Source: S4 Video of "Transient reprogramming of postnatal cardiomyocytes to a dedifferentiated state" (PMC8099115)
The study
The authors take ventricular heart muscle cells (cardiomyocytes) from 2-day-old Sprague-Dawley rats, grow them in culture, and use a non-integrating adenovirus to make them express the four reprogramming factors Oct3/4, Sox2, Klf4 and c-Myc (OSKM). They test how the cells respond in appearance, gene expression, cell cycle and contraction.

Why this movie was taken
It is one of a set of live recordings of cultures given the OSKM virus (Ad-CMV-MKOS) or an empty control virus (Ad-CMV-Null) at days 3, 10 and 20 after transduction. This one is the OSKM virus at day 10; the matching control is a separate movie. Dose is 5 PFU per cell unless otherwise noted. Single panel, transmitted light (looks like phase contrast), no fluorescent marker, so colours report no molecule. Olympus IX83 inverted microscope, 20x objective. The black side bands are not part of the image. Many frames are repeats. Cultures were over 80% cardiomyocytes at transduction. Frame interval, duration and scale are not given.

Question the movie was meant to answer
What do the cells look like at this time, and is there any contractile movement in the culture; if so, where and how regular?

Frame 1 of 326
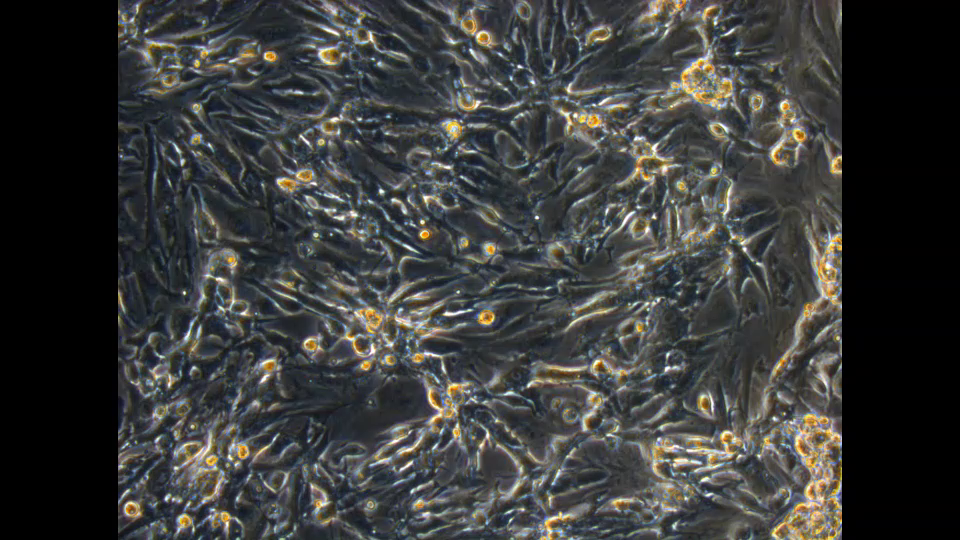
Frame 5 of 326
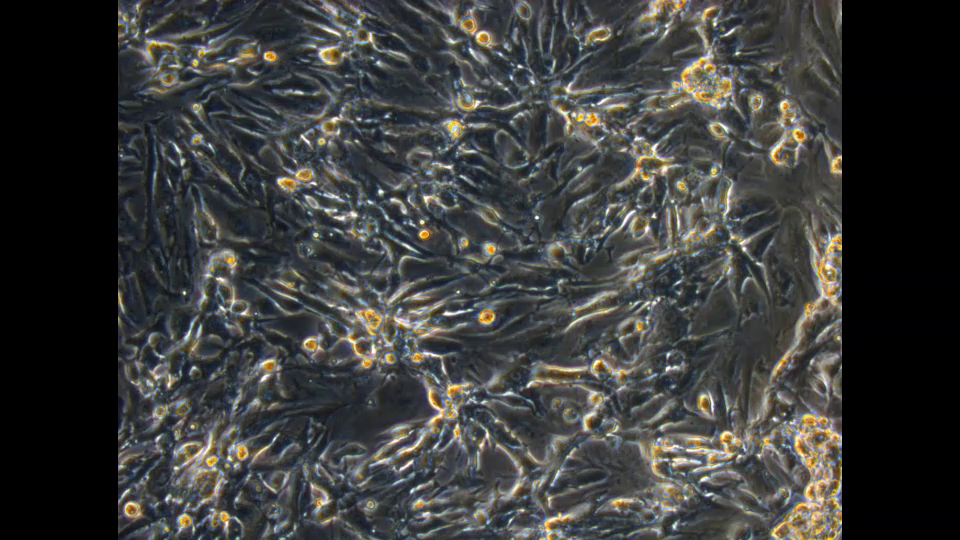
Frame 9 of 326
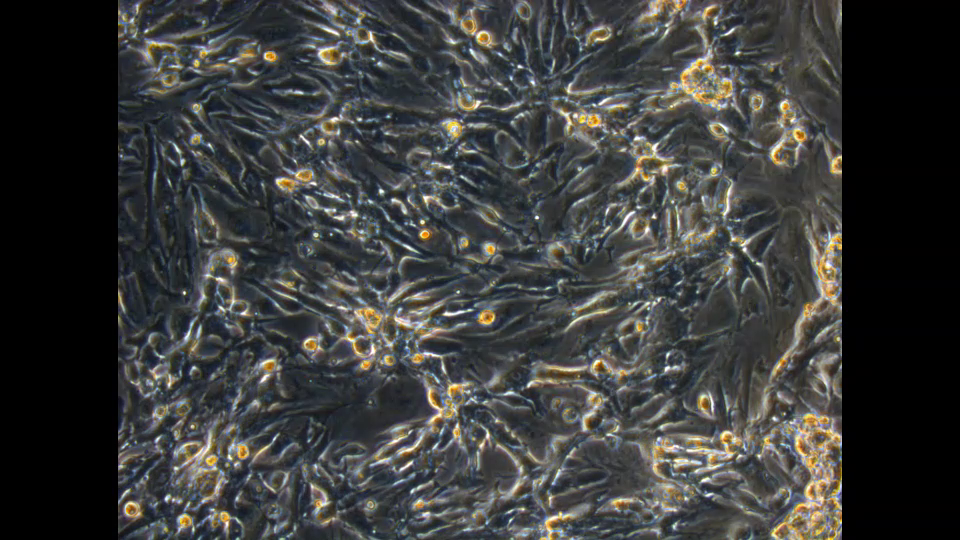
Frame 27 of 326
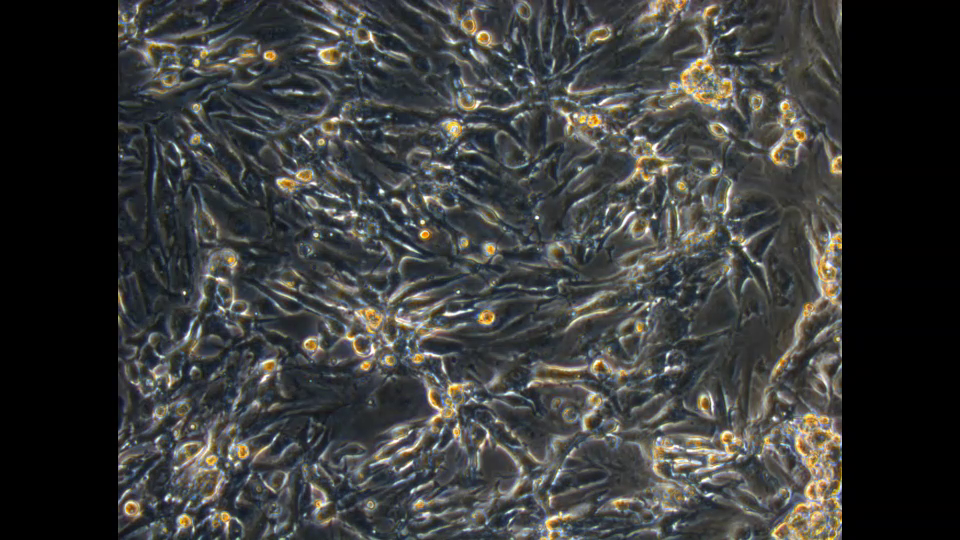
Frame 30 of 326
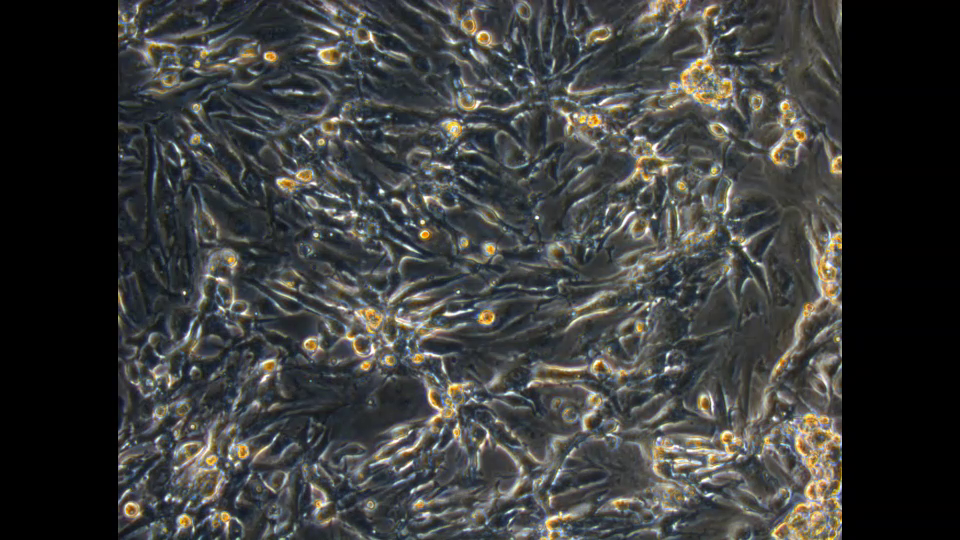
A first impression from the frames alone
A mostly spindle-shaped OSKM layer still beats as one mechanical unit. Seen: four brief contractions draw cells toward many separate nodes within a few frames of each other. Each returns to the same arrangement, and no site beats alone between them. Few cells have the broad, spread shape usual for cultured neonatal cardiomyocytes. Known: field-wide twitching needs excitable cells with working myofibrils and electrical coupling. Inference: loss of typical shape by day 10 has come apart from loss of excitation-contraction coupling and conduction. Either spindle cells keep the contractile machinery, or a minority of myocytes at nodes drives a coupled or passively pulled non-myocyte layer.

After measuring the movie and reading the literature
OSKM heart-cell layer beats together, like controls
Ten days after receiving reprogramming genes, this one field of rat heart cells twitched four times as a unit, but its slender radiating cells look the same in three control-virus movies and the authors already report that beating had come back, so cell shape and beating have not visibly come apart.

What cannot be answered comes first. Naming the contracting cells needs calcium imaging and staining of this field; neither exists. A strain test was run and did not decide. There is one field per condition.

What moves. The layer twitches four times. In 4 of 4 twitches, 34 of 34 patches shorten and 1,276 of 1,285 moving blocks take part; the blocks were chosen from the mean beat, so this measures consistency. Nearly half the field shifts over half a pixel, with the same pattern each time (r 0.957-0.985). The recording is too coarse to show a leading site. Between twitches, 0 of 2,312 node-images reach a fifth of a beat, whereas the same measure finds 136 of 136 true node-beats. Against this, frame 30 shows 260 displaced blocks, more than other quiet refreshes. They are scattered and unlike the beat; I read them as compression, without explaining their size. The observation stands.

What it means. A split between shape and beating requires abnormal shape. In 3 of 3 Null movies, cells are just as elongated and radiating, alignment is similar (0.36-0.46 against 0.41), and Figure 5C shows the same. The flatter field is OSKM day 3, which has one weak event over about 19% of the field. So in these single fields shape and beating change together, as the authors say. Against this, Figure 6A shows MKOS cells more elongated than Null at day 10, mostly a test of another medium.

Who contracts is untested. More aligned blocks stretch (37%) than shorten (27%), which a passive layer would predict, but Null fields do likewise, and an anchored layer must. At day 10 about 22% of nuclei are still SOX2-positive and transcripts stay high, and Myh6 is still low in Figure 2D, though not in Figure 5B. So recovery cannot be put down simply to OSKM disappearing. Nor can the movie show whether SOX2-positive cells beat: about 78% of nuclei are negative and could suffice.

Uniformity. Sign-free correlation gives 5% of weakly related pairs here, 26% in Null day 10, 12% in Null day 3 and 1% in both day-20 movies. My earlier signed figures overstated the Null day 3 disorder. I attribute none of this to OSKM.

In print. The authors cite this movie for beating partially restored at day 10. Dedifferentiated myocyte-derived spheres beat (PMC2933247) and joined clusters synchronise (PMC8178324). Only the measurement is new.

Verdict: a real, coordinated beat and an ordinary, already reported recovery; the proposed dissociation is not supported.

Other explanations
1) A passive non-myocyte layer pulled by few myocytes: passive cells contribute (about 30%), dominate (about 8%). For: 37% of aligned blocks stretch >1% along their axis, 27% shorten. Against: Null fields give the same sign of mixture (stretch 28-39%, shorten 12-23%), and stretch between shortening patches is expected in an anchored layer. Not settled.
2) Cells still expressing OSKM and dedifferentiated do much of the beating: about 12%. For: about 22% SOX2+ nuclei at d10, low Myh6 in Fig 2D. Against: Null cells share the shape; the authors tie altered morphology to loss of beating at d3. No OSKM marker in the movie.
3) SOX2-negative or little-affected myocytes do most of the beating: about 40%, compatible with the main explanation. For: about 63% of nuclei are SOX2-negative even at d3 and about 78% at d10; sarcomeres were disassembled in only about 20% of cTnT+ cells at d3-5 (Fig 2G). Against: the single OSKM d3 field barely moves, more than a 20% loss would suggest.
4) Stage movement or codec artefact causes the four twitches: <1%. Shift is at most 0.05 px and 34 of 34 patches repeat in 4 of 4 events.

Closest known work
Nearest: PMC8099115 (source; opened), same movie and same fact, beating back by d10. Left as new: only a measurement of how uniform the beat is in one field. 
PMC2933247 (passages opened): spheres of myocyte-derived dedifferentiated cells often beat rhythmically and express Cx43, read there as competent excitation-contraction coupling; differs in adult cells, spheres, no OSKM. 
PMC8178324 (passages opened): joined cardiomyocyte clusters synchronise at a slower rhythm; no reprogramming. 
PMC8762525 (passages opened): commentary on reversible OSKM reprogramming of adult mouse cardiomyocytes; no beating culture. 
PMC10920281, PMC7904933 (abstracts in search only, not opened): myofibroblasts coupled to neonatal rat myocytes alter conduction.

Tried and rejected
TV-L1 optical flow too noisy. Signed pairwise correlations could turn one beat negative by arbitrary sign, so I replaced them with |r|: Null d3 fell from 46% to 12% and Null d10 from 32% to 26%; my earlier statement that Null d3 beats in out-of-step groups is withdrawn. Local event at frames 20-34: read as codec-related, with its size unexplained. Active-versus-passive strain test: inconclusive. 'More uniform than Null d10' (5% v 26%) is real in these two fields but not attributed to OSKM: Null d20 is at 1%, and Null d10 has large clumps. Earlier claims that OSKM fades and that most of the d3 layer had been affected were narrowed after Fig 1. No rates in time: frame interval unknown.

